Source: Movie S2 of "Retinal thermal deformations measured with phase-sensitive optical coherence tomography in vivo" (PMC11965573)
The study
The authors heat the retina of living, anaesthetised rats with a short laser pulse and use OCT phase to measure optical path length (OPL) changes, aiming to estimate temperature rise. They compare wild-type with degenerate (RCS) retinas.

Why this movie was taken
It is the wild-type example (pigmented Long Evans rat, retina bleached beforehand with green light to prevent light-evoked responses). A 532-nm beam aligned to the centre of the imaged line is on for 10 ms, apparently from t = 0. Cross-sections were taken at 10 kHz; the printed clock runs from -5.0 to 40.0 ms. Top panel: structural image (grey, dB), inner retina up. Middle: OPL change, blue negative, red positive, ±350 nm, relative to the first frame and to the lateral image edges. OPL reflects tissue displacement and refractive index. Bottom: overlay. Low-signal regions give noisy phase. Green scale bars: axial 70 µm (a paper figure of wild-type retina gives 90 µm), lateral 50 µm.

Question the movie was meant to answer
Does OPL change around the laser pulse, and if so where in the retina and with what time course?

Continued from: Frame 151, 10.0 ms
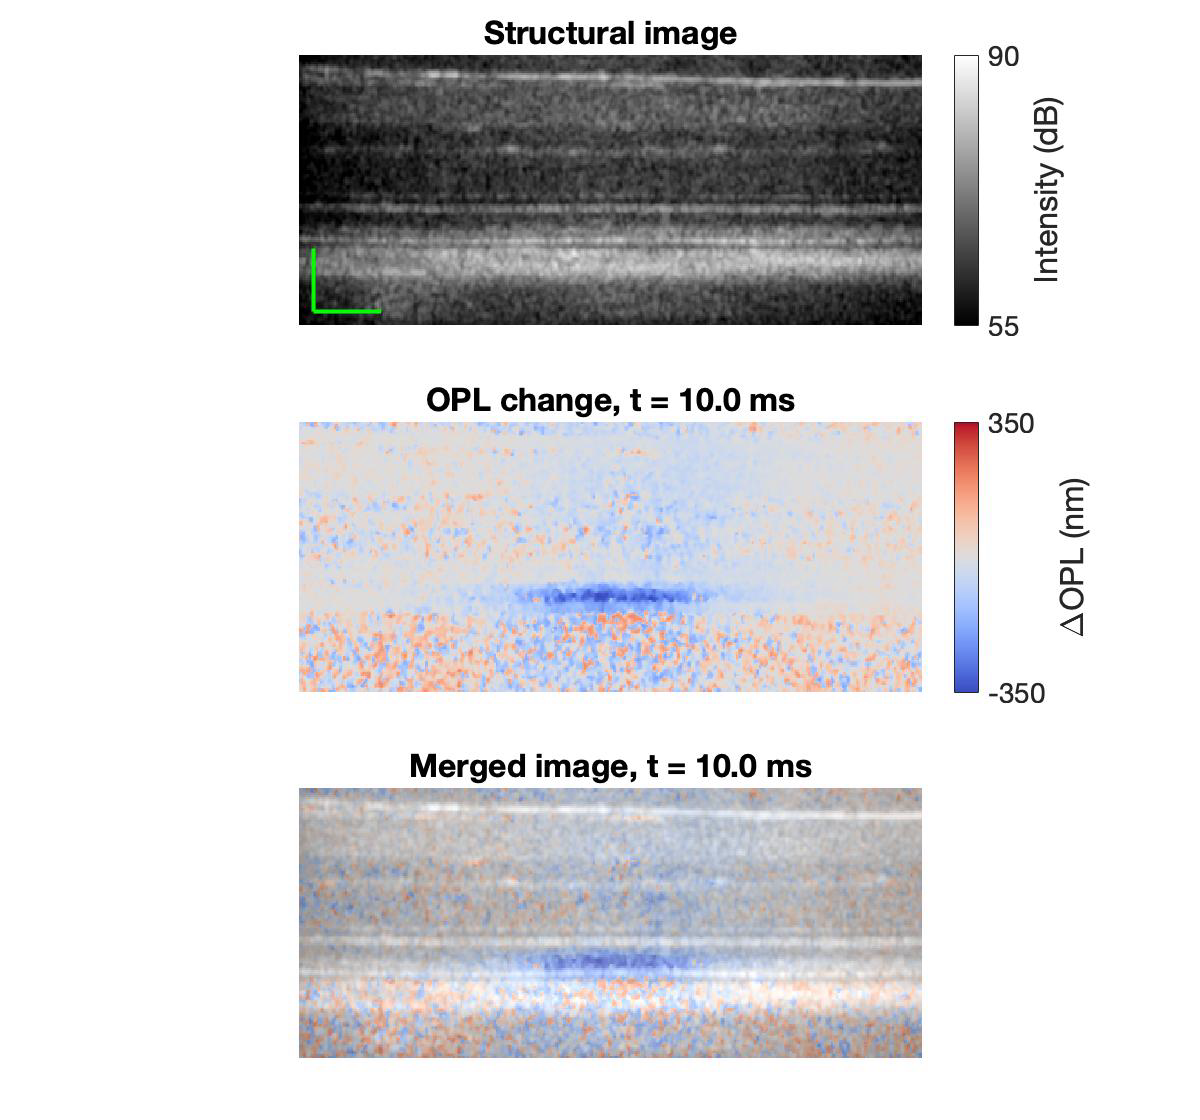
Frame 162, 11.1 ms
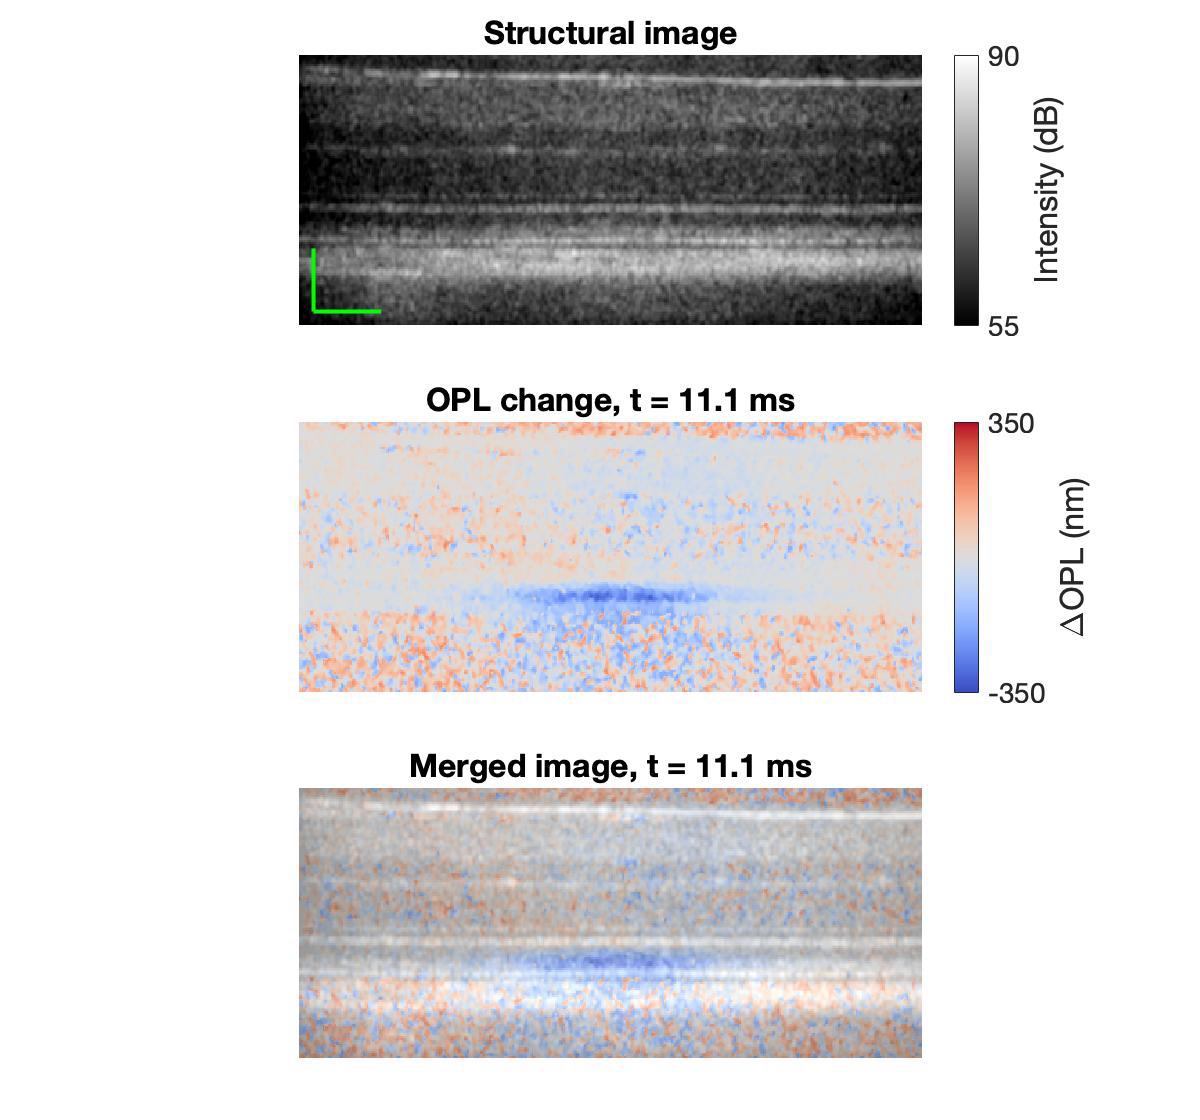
The outer retina has begun to cool now that the pulse has ended. The negative path change at the outer-segment tips and RPE contact has eased within about 1 ms, from roughly 300 nm to about 245 nm. Its width hardly changes, and faint flanks persist. The layer just around the melanin can lose heat this quickly because temperature gradients there are steepest: heat diffuses about 25 µm in 1.1 ms. A zone as wide as the beam should take several times longer to cool. Prompt reversal at laser-off favours heat over a light-triggered outer-segment contraction, which in dark-adapted rat rods persists for seconds (PMC12775420).

The lifted layers react even faster. Within about 1 ms of laser-off the external limiting membrane and inner/outer segment junction swing from about −35 nm to about +10 nm, and the inner plexiform layer relaxes from about −40 to −20 nm. Because the shift began within about a millisecond of laser-on and is released as quickly at laser-off, it is very probably driven by the heated outer tissue, not by breathing or drift.

Beneath the core, the choroid has gone from mixed positive and negative to mostly negative, as expected if wrapped values returned to range.

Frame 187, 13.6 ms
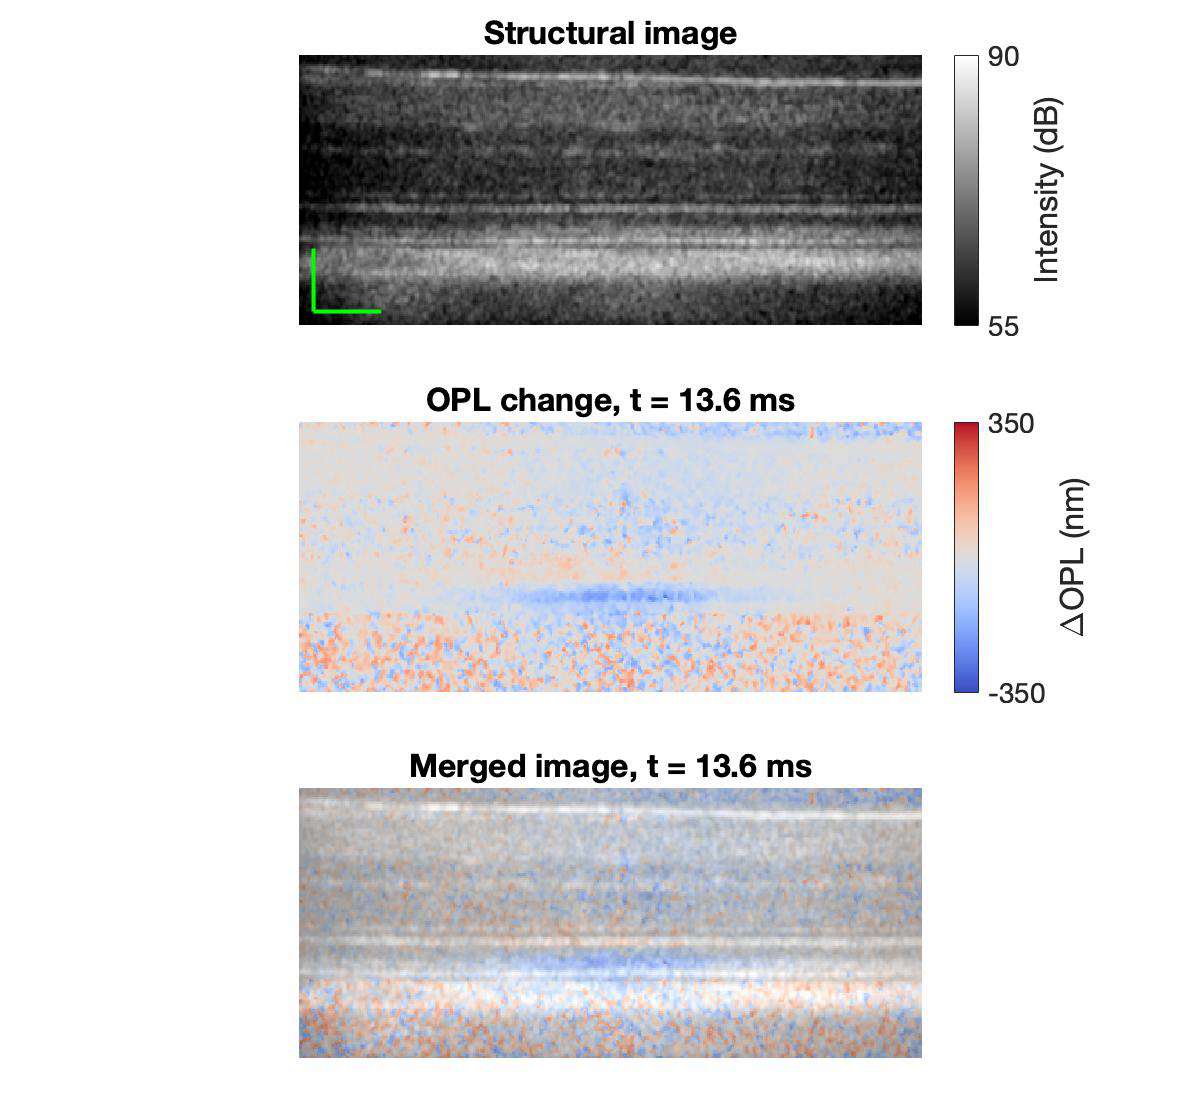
The outer retina keeps cooling now that melanin no longer absorbs laser light. The negative path change at the outer-segment tips and RPE contact has fallen steadily to about 175 nm, a little over half its peak, while its core stays about 135 µm wide. A fall without obvious broadening suggests heat is leaving mainly along depth, into photoreceptors and choroid, where the gradients are steepest. The continuing recovery, with layer reflectivity unchanged, suggests largely reversible thermal expansion and index change. Just under the band the choroid is still mostly negative, fading into noise deeper down, where blood flow probably scrambles the phase.

The layers above no longer move together. The external limiting membrane and inner/outer segment junction have passed through zero to about +20–30 nm, while the inner plexiform layer reached its smallest shift near 12 ms and is turning negative again, to about −30 nm. They moved in step for most of the pulse, so the optical path between them has since lengthened by nearly 50 nm. Whole-tissue motion would not separate them. Heat arriving from below could be expanding the photoreceptor nuclear layer, or the released retina may be relaxing unevenly.

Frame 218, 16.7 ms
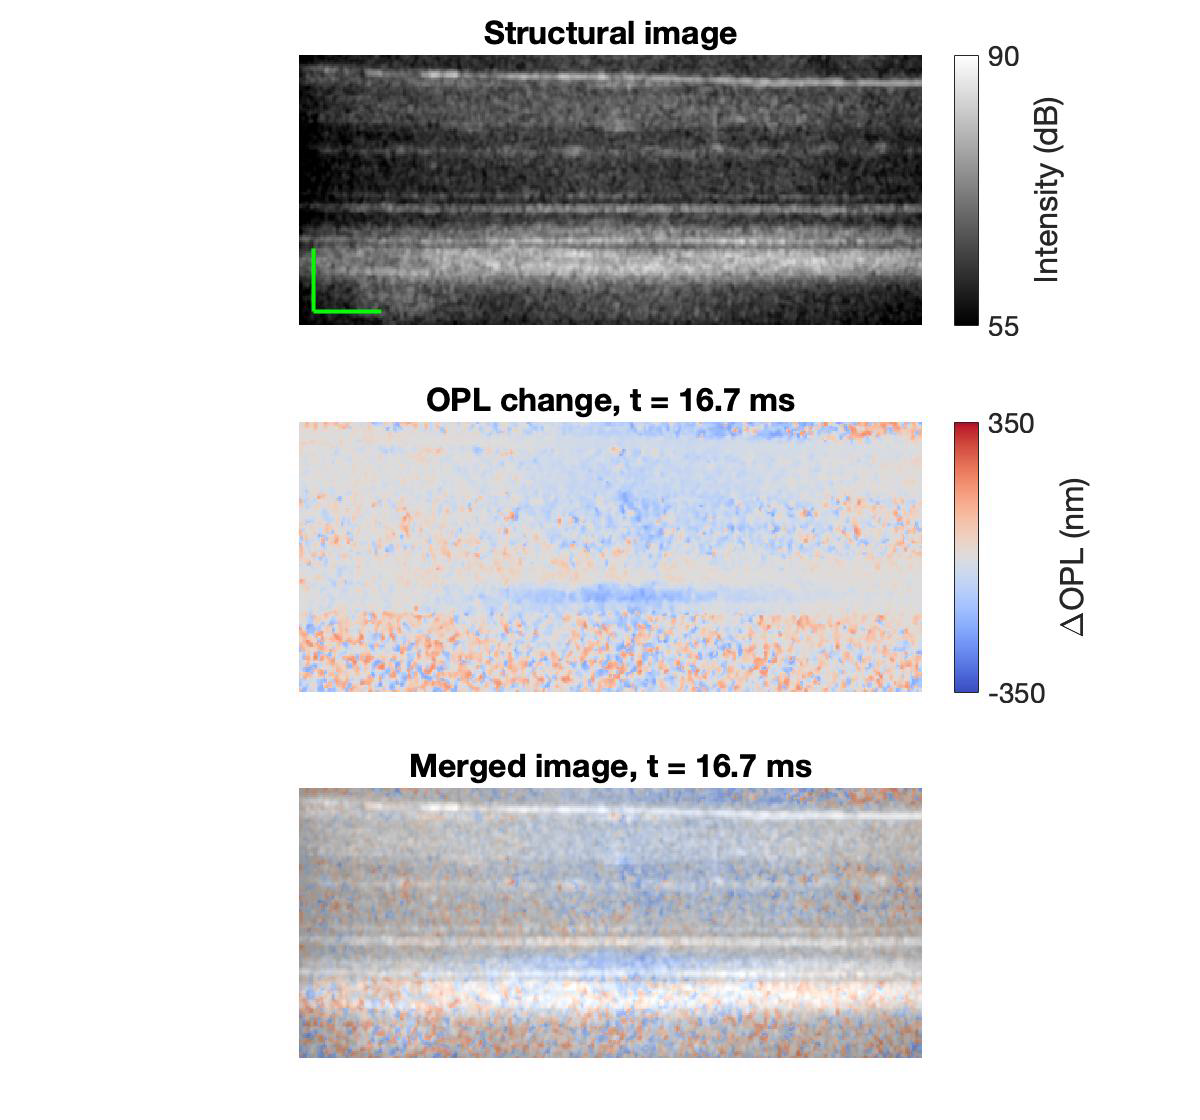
The outer retina keeps cooling, but more slowly. Over these 3 ms the negative path change at the outer-segment tips and RPE contact eases only from about 175 to about 135 nm, with little change in width. Diffusion predicts this: the steep gradients around the melanin even out first, leaving a broader warm zone that loses heat more gradually.

Meanwhile the inner retina moves the other way. Its negative shift has grown progressively to about 50 nm, spreading broadly through the inner plexiform and inner nuclear layers, with about 30 nm at the nerve-fibre boundary. The external limiting membrane and inner/outer segment junction stay near zero or slightly positive, so a rigid shift does not fit. The optical path between them and the plexiform layer has lengthened to about 60 nm, mostly within the photoreceptor nuclear layer, where the shift fades with depth. Heat could have diffused almost 100 µm by now, so warming photoreceptor nuclei may be expanding and pushing the inner layers toward the vitreous. Delayed elastic relaxation remains possible.

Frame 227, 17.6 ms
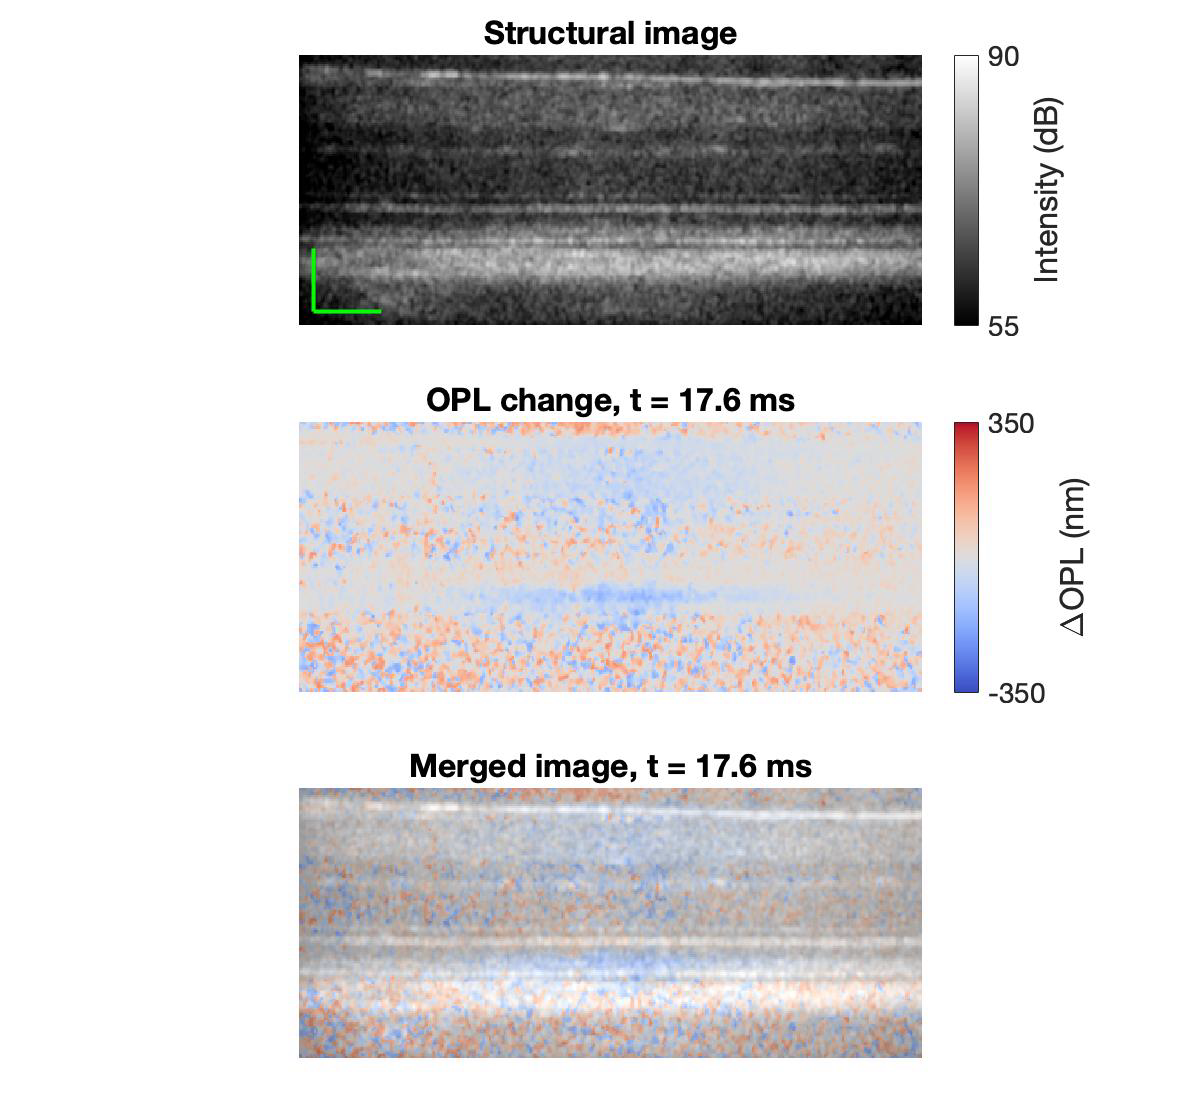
The outer retina is still cooling slowly. Over this 0.9 ms the negative path change at the outer-segment tips and RPE contact eases only slightly, to about 120 nm, and keeps its width. That is expected once the steep gradients around the melanin have evened out, because the remaining warm zone must lose heat over longer distances.

The inner retina holds its response. The nuclear layers return toward mixed-sign noise, so the negative region looks weaker, but the inner plexiform layer still sits near −50 nm after a waver of only about 10 nm. The probable inner/outer segment junction stays slightly positive, at about +15–20 nm. The path between the two therefore remains about 65 nm longer than before the pulse. Heat spread over about 100 µm needs roughly 10–20 ms to drain away, so this steadiness fits warmed, expanding photoreceptor nuclei; slow elastic relaxation fits equally well. The brief waver is probably slight tissue jitter.

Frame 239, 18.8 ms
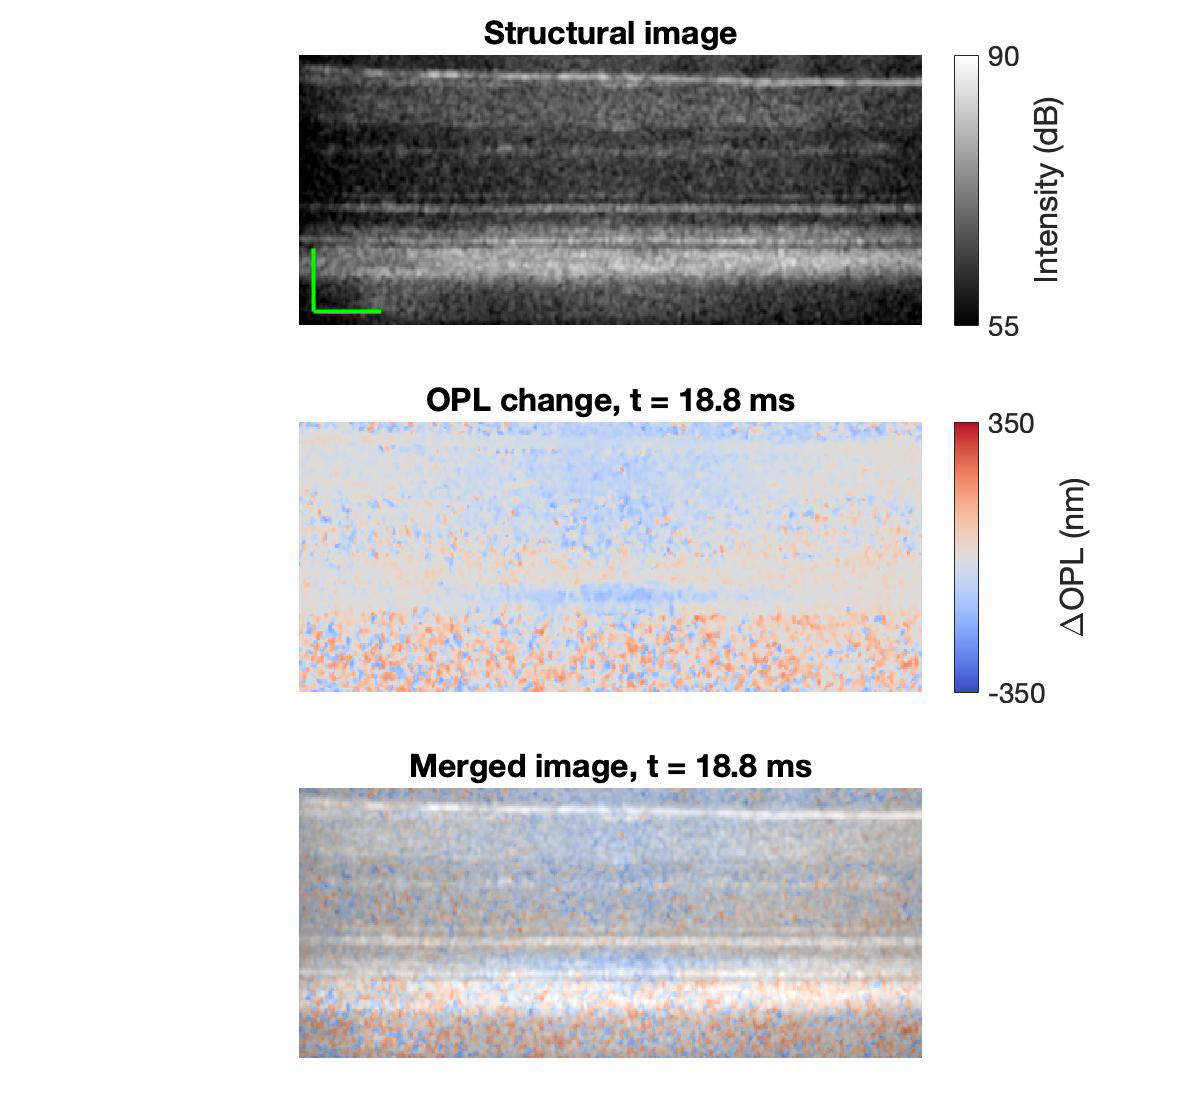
The outer retina is still slowly losing heat. The negative path change at the outer-segment tips and RPE contact is now near 110 nm, with its width essentially unchanged. That fits a broad, smoothed warm zone draining over long distances.

The inner retina's response grows in the opposite direction. The inner plexiform layer, above the heated zone, now sits at about −60 to −70 nm, with the shift reaching into the nuclear layers, where sign changes remain mostly noise. It wavers by about 10 nm within fractions of a millisecond, too fast for heat diffusing, so those wavers are probably jitter; the trend beneath them is more informative.

With the external limiting membrane and inner/outer segment junction still near zero, the path between them and the plexiform layer has lengthened to about 70 nm. Mildly warmed, expanding photoreceptor nuclei could be pushing inward, but slow elastic relaxation after the pulse remains possible.

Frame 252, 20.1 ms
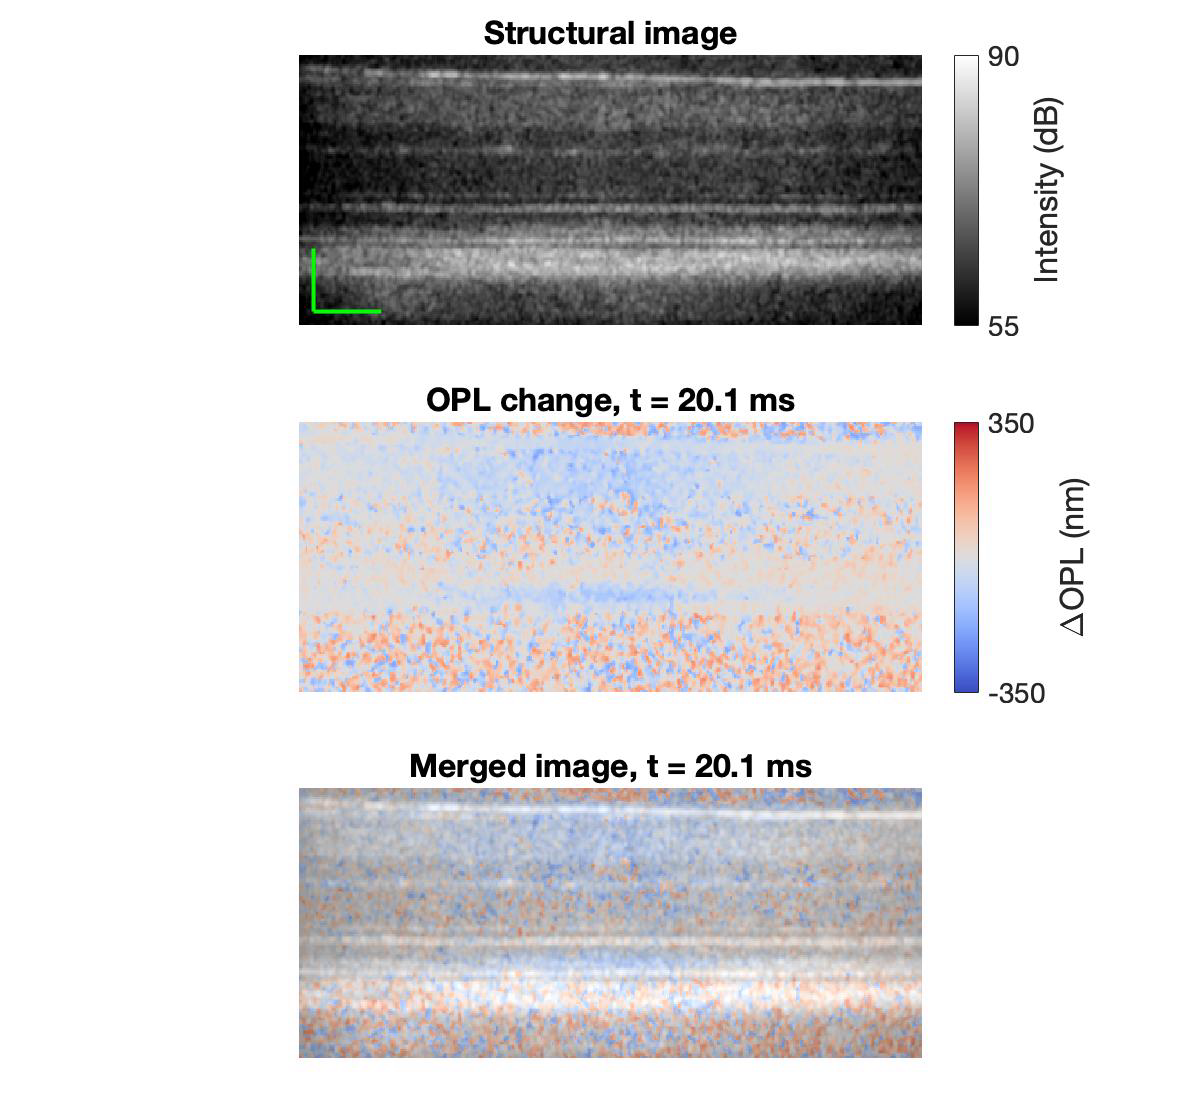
The outer retina is still losing heat slowly. The negative path change at the outer-segment tips and RPE contact eases to about 100 nm without broadening, which fits a smoothed warm zone draining over long distances.

The inner plexiform layer's negative shift is still growing, to about 75–80 nm, strongest above the beam and fading toward the flanks. Motion shared by the whole width should cancel, because path change is referenced to the lateral edges. A shift that stays centred here and has grown steadily since about 12 ms therefore points to a local, probably pulse-related change. Photoreceptor nuclei warmed and expanding beneath could push this layer inward, while the probable external limiting membrane and inner/outer segment junction stay near zero. Slow elastic relaxation remains possible, and mixed-sign noise in the nuclear layers blurs exactly where the path is lengthening.

